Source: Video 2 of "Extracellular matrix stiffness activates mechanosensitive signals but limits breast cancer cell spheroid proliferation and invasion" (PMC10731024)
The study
The authors embed pre-formed spheroids of human breast cancer cells in 3D collagen I gels (with fibronectin), stiffened to different degrees with the crosslinker ribose (0, 50 or 200 mM; about 0.2, 0.4 and 1.2 kPa), and test how matrix stiffness affects signalling and cell behaviour.

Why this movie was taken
Videos 1-3 are live high-resolution imaging of F-actin in spheroids of HCC1954 cells, an invasive, epithelial-like line, in 0, 50 and 200 mM ribose gels. From the file order this is probably the 50 mM gel, but no caption or label confirms it. One greyscale panel: LifeAct-GFP, which labels F-actin (brighter means more signal). The collagen is not visible as a separate channel. It is probably a projection of a confocal stack. The methods describe similar spinning-disk timelapses (40x water objective, 24 h after embedding, every 5 min for 30 min), but this file has 16 frames, so its interval is unsure. No clock or scale bar is visible in the frames.

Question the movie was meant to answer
How is F-actin organised in the spheroid, particularly at its boundary, and how does it change over time in a gel of this stiffness?

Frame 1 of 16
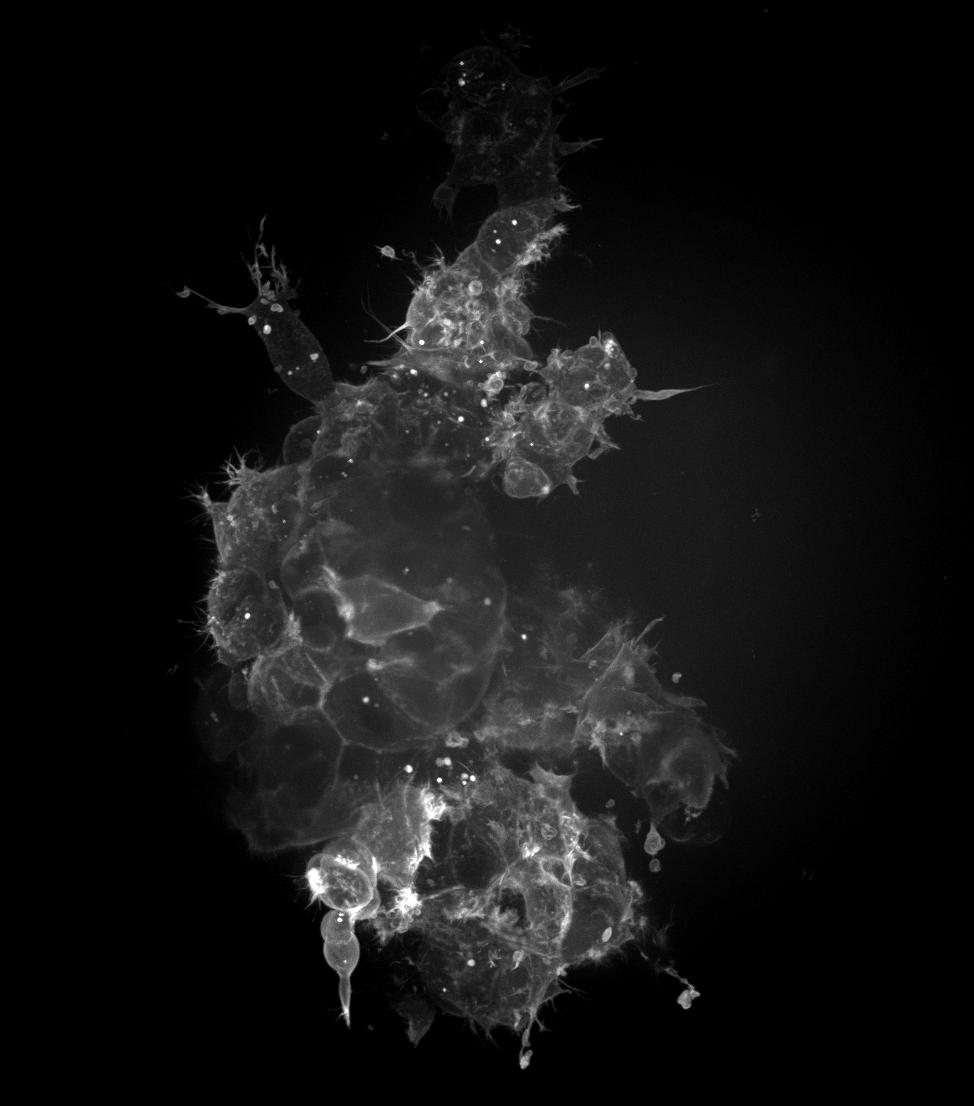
This spheroid of HCC1954 breast cancer cells is already pushing into its collagen as irregular, multicellular lobes rather than keeping a smooth, round edge. LifeAct-GFP shows where each cell keeps its F-actin. In epithelial-like cells, a thin actomyosin cortex is normally coupled through cadherin junctions to neighbours, while at the matrix face actin polymerisation pushes out protrusions that integrins can anchor to collagen and fibronectin, letting myosin pull. A stiffer gel resists that pull and is also harder to squeeze through, so the experiment asks how boundary actin behaves at this stiffness, probably the 50 mM ribose gel.

Two actin arrangements coexist. Interior cells are large and packed, outlined mostly by thin actin along shared borders that meet at vertices, which suggests intact cell-cell contacts. A few interior sites carry more: the ends of one spindle-shaped cell, and a compact focus where several cells meet just below it, so dense actin is not confined to the matrix face. Cells facing the matrix bristle with filopodium-like spikes and carry dense actin patches, brightest in the lower lobe. One elongated cell, still attached at its rear, extends a branched, spiky front into the gel; another protrusion is swollen and pinched like beads, perhaps squeezing through a tight gap or blebbing. Brightness between cells partly reflects LifeAct expression and depth, so organisation is the safer comparison. Whether these protrusions are growing, retracting or held in place needs later frames.

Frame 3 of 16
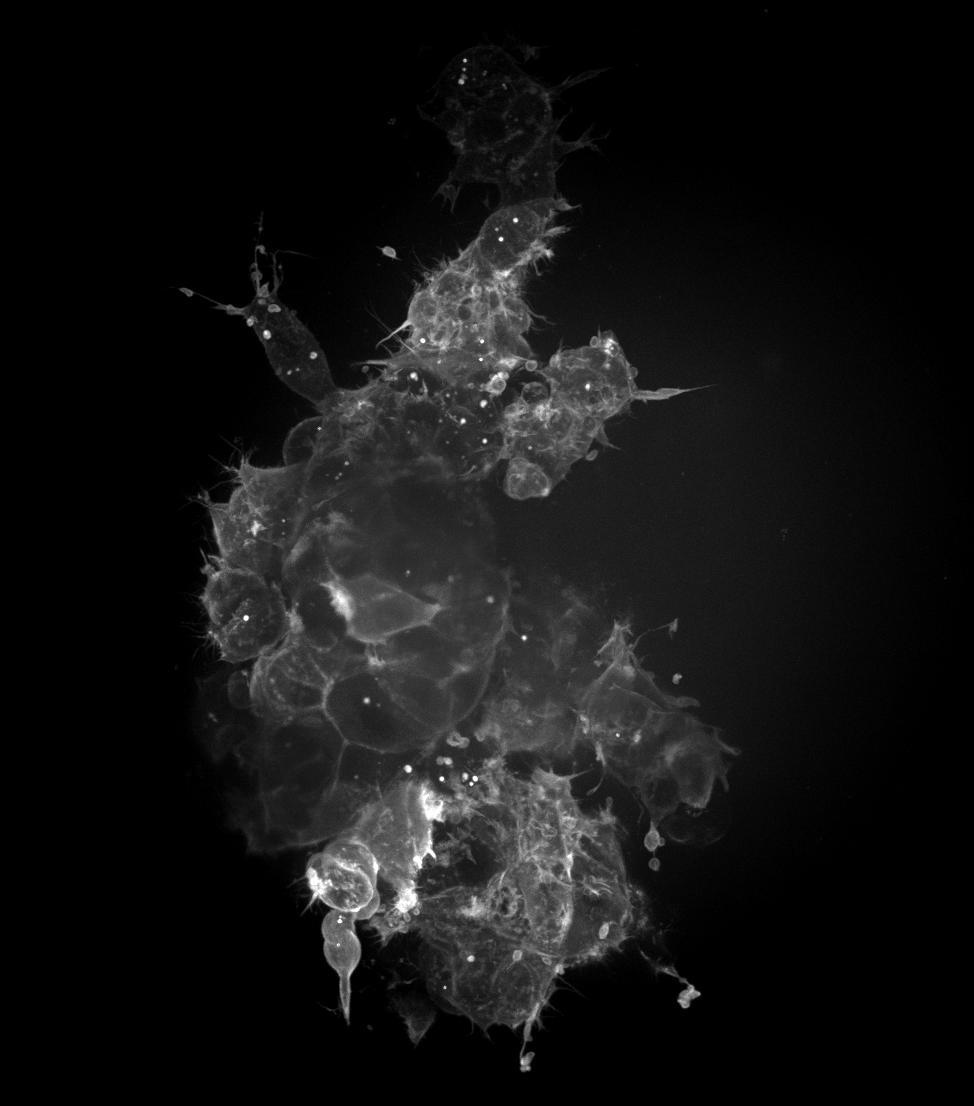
The spheroid remodels its boundary actin while its overall shape barely changes: fine protrusions and surface meshwork turn over within one or two frames, whereas the lobes and the cell borders inside hold. The elongated cell loses much of its branched front, leaving a few thin, beaded strands, although its body stays put and its side branch remains extended. On the lobe below and across the spheroid from it, a broad spike thins into a curled strand ending in a small knob, then straightens by frame 3. Its end lies slightly farther out than the spike did, so the protrusion has lengthened while losing thickness; the knob may be a contact held by collagen, but adhesion is not labelled. The beaded protrusion and the long spike on the upper lobe persist, so change at the surface is local.

In the lower lobe, the actin bundles rearrange while the brightest edge stays in place, as expected if filaments assemble and disassemble around longer-lived, perhaps adhesive, sites. The interior also remodels: one end of the spindle-shaped cell gains actin, possibly by local contraction or polymerisation, while the focus at the vertex below it brightens in frame 2 and weakens by frame 3. No net invasion is evident yet.

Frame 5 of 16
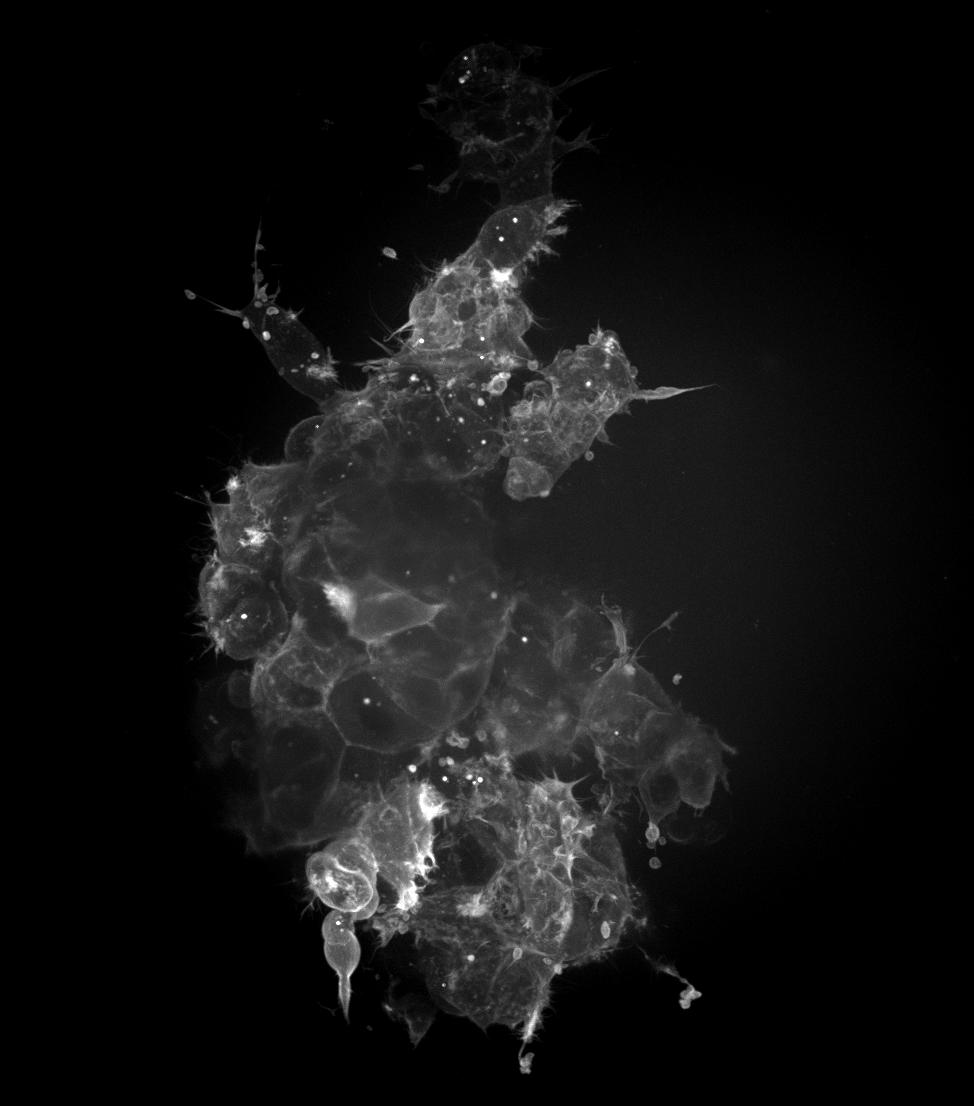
The spheroid assembles F-actin in local bursts, at different places and times rather than as one coordinated wave. The dense focus at the neck between the upper rounded cell and the mesh-covered lobe, a small spot in frame 3, is distinct by frame 4 and intensifies by frame 5. A patch on the side lobe also strengthens by frame 4, and a compact tuft lights up at that lobe's upper corner in frame 5, when a spiky patch at the elongated cell's rear becomes obvious. These could be Arp2/3-driven assembly or RhoA-myosin contraction; LifeAct alone cannot separate them, and the neck does not clearly narrow.

Other sites lose or move actin. The rounded cell above the beaded protrusion loses its bright patch at the outer edge while a dense patch builds farther in; its cortex stays intact, so actin is being redistributed within that cell. Inside the spheroid, the vertex focus has gone by frame 4, whereas the spindle-shaped cell's actin-rich end remains strong. On the lobe with the thin, knobbed strand, a taller forked protrusion now extends beside it, suggesting repeated probing of the collagen. Interior borders persist, and the lobes still do not advance.

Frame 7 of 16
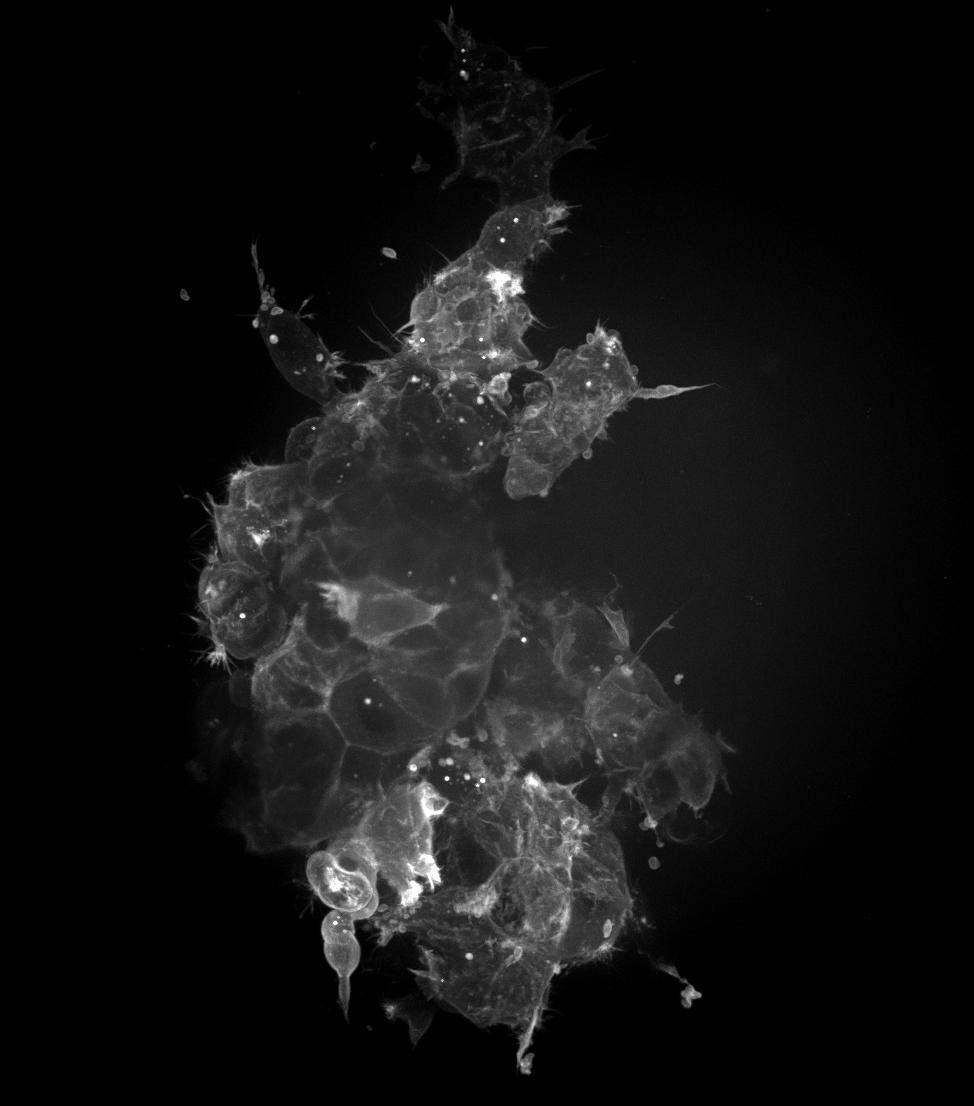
The boundary cells now shift protrusive activity between sites: the cell at the tip of the upper lobe extends while the elongated cell withdraws. The tip cell loses its rounded outer edge and pushes pointed, spiky projections farther into the gel over both frames, and the bright bodies inside its front shift outward with it, by roughly an eighth of a neighbouring cell's width. This is the clearest outward extension so far, though its base stays put. The elongated cell's side branch lets go of its terminal knob: a gap separates them by frame 6, and the remaining stub is gone by frame 7, with the knob left in the gel. The knob probably stayed stuck to collagen while the shaft thinned or broke. The cell's front shifts back toward the spheroid and keeps one main strand, but its flank and rear still sprout spikes, so protrusion has moved from front to side rather than stopped.

Actin bursts also have different lifetimes. The neck focus broadens, and the rounded cell on the side lobe gains a spiky tuft, whereas the spindle-shaped interior cell's dense end loosens into a dimmer, ragged fan, so that accumulation was not a fixed structure. The beaded protrusion and most interior borders hold.

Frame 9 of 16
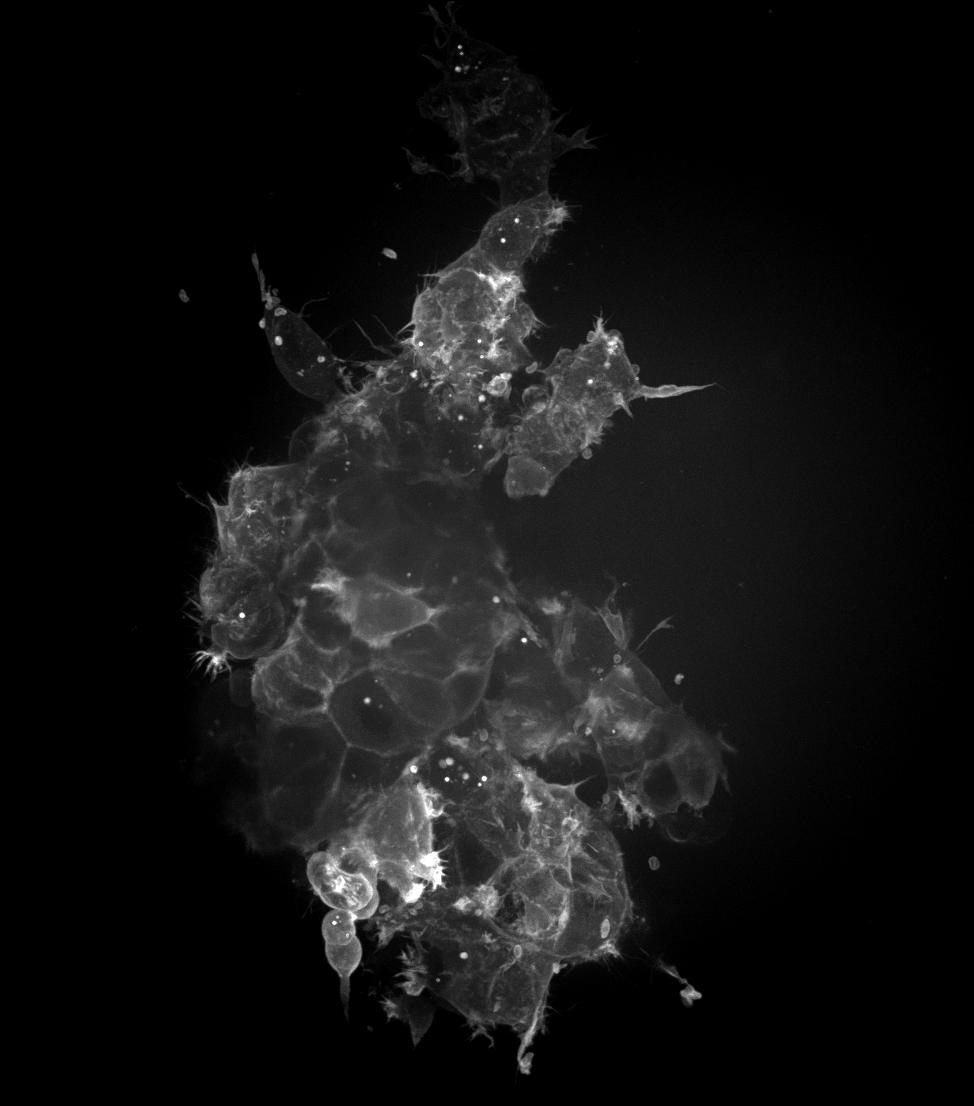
The boundary cells are dismantling some actin bursts while starting new ones elsewhere, so the spheroid's protrusive activity keeps moving while most of its edge stays where it was. The dense focus at the upper neck, still strong in frame 8, breaks up by frame 9 into a looser mesh over the adjoining lobe. The neck keeps its width, so the burst ended without lasting constriction. The side lobe's bright patch and corner tuft fade over the same interval and the elongated cell's rear patch shrinks, while the tuft beside the rounded cell splays into longer spikes.

A spiky fan on the lower lobe's outer edge, just starting in frame 7, is full by frame 8, and another bursts out on the neighbouring lobe's underside by frame 9, where a knobbed extension had hung. Bundled filopodia are a likely basis, perhaps testing the collagen for adhesion. The lower lobe's brightest edge also becomes spikier but stays put, fitting a longer-lived, perhaps adhesive, site. The upper tip cell is the exception to the static outline: it loses a long thin side spike, yet its front and the bodies inside it move slightly farther out. Interior borders and the beaded protrusion persist.

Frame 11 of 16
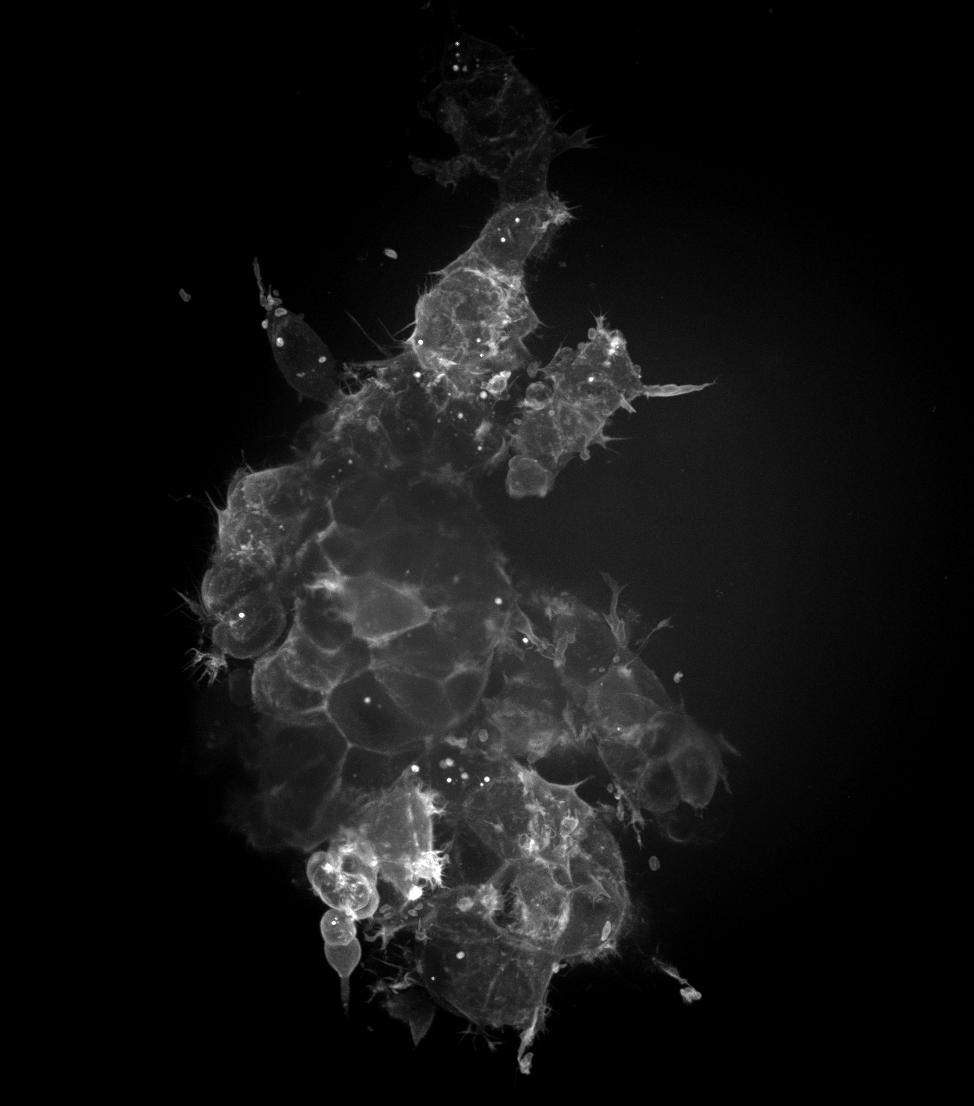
The boundary cells withdraw much of their recent probing, so many of these extensions look like trial contacts. The upper tip cell behaves differently: it loses the pointed projections it had pushed into the gel and its front becomes smooth by frame 11, but that front stays well ahead of where it was before they appeared, and the bright bodies inside have followed it. The projections therefore came before a small, real advance. Lower on the same lobe, a broad, ruffled protrusion spreads sideways into the gel by frame 11. The new fans on the lower lobe and the neighbouring lobe's underside spread into longer, separate spikes in frame 10, then thin and shrink. Actin disassembly or rearward pulling without firm anchorage to collagen could explain their loss, but adhesion is not labelled.

Assembly continues elsewhere: the forked protrusion becomes taller and narrower, and the rounded cell's tuft dims and splays as fine spikes appear beside it. On the lobe bearing the long spike, a small rounded body at its inner edge, rimmed with actin since the start, gains a denser cap at its base that points into the notch; fine spikes also lengthen on this lobe's outer edge. The lower lobe's brightest edge, the long spike and the interior borders persist.

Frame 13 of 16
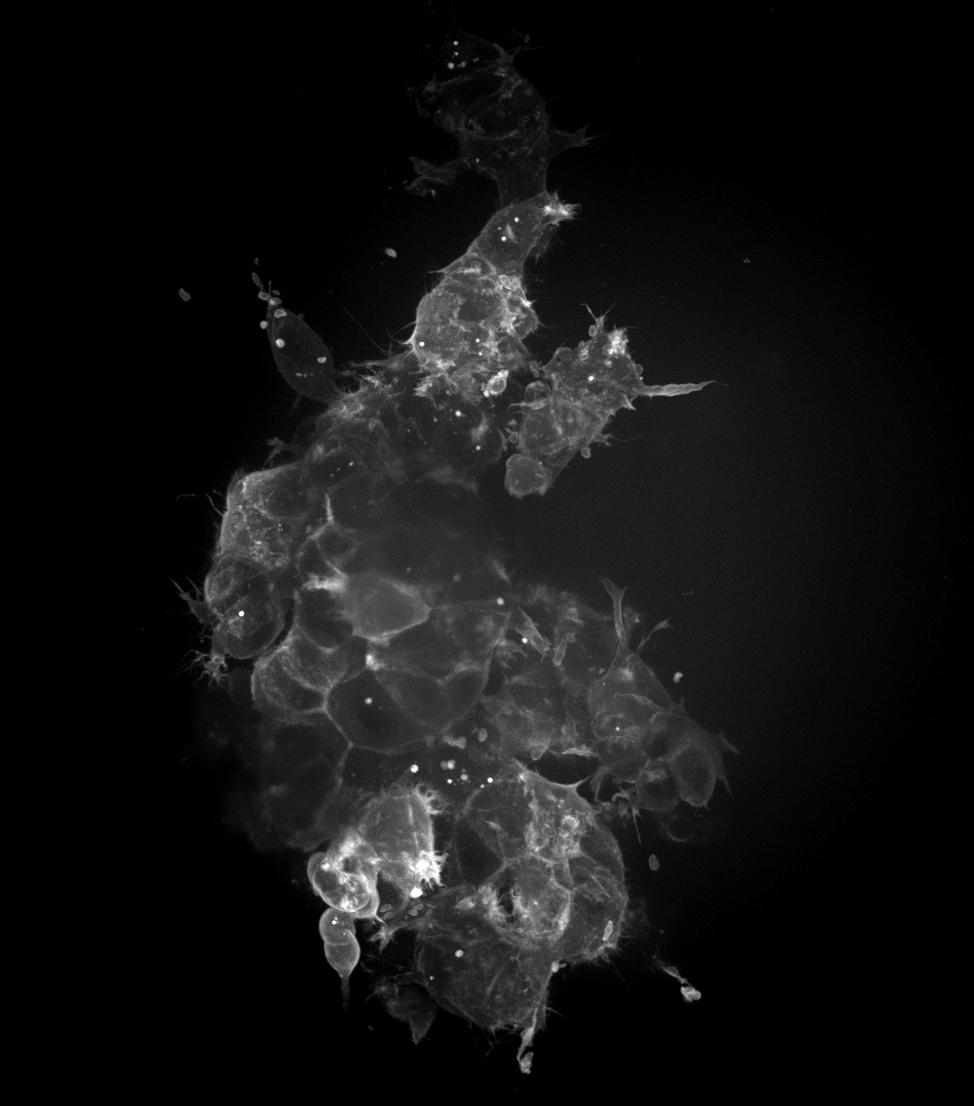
The spheroid's interior renews an actin burst at a place it has used before: F-actin builds up where several packed cells meet, appearing as a faint spot in frame 12 and a compact focus by frame 13, at the same vertex that carried a focus in the opening frames. The adjoining borders keep their positions. Return to one vertex suggests a site that repeatedly comes under tension or recruits actomyosin; without a myosin or junction marker, this remains a guess. Nearby, contacts toward the side lobe also show sharp, bright actin lines.

In the lower lobe, actin thickens on both sides of the dark gap beside the rounded cell, turning dispersed patches into a rim around it; the gap may be an opening between cells or a membrane infolding. The elongated cell loses its last obvious front strand, leaving separate beads in the gel beyond its smooth body, which fits further withdrawal with remnants held by collagen. The forked protrusion persists, and the cell at its base now tapers toward it, suggesting traction on an anchored extension. On the upper tip cell, the broad side protrusion persists and a new tuft forms at its shoulder by frame 13, so protrusive activity has moved to its flanks. The upper rounded cell's outer tuft brightens, but the long spike, brightest lower edge and overall outline hold.

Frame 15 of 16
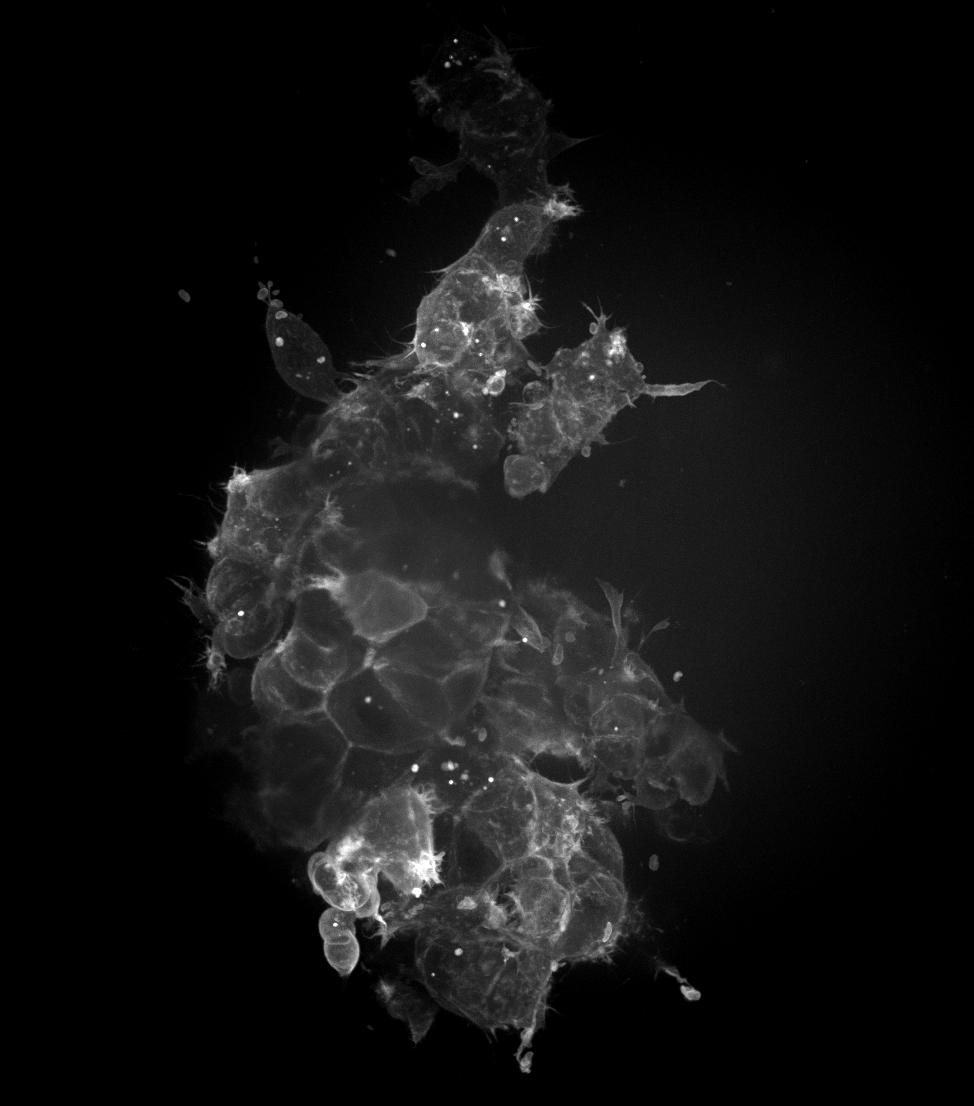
The interior actin focus again proves short-lived: it persists in frame 14, then stretches into a dimmer band along one cell-cell border by frame 15. The packed cells keep their arrangement, so this looks like a brief junctional actin pulse without neighbour exchange, the second at this vertex. Nearby, a sharp, straight actin line loosens into a spiky tuft, showing that some internal contacts also remodel.

At the surface, the side lobe's diffuse mesh dims as spiky foci form at its upper corner and outer edge by frame 15, probably through local assembly or actomyosin gathering. The corner had hosted an earlier burst, so surface bursts can also return to a favoured site. The mesh-covered lobe develops a rounded, actin-rimmed contour, perhaps a bulge or a contracting cell. The upper tip cell keeps strong tufts on both shoulders while its side protrusion broadens. A small projection enlarges into the central gap, while the beaded protrusion loses its thin tail and becomes more compact. The forked protrusion broadens into a blade and the taper beneath it fades, weakening my suggestion of sustained traction. The lower lobe's dark gap shrinks, as it had around frames 3-4, so it opens and closes rather than being a lasting separation.

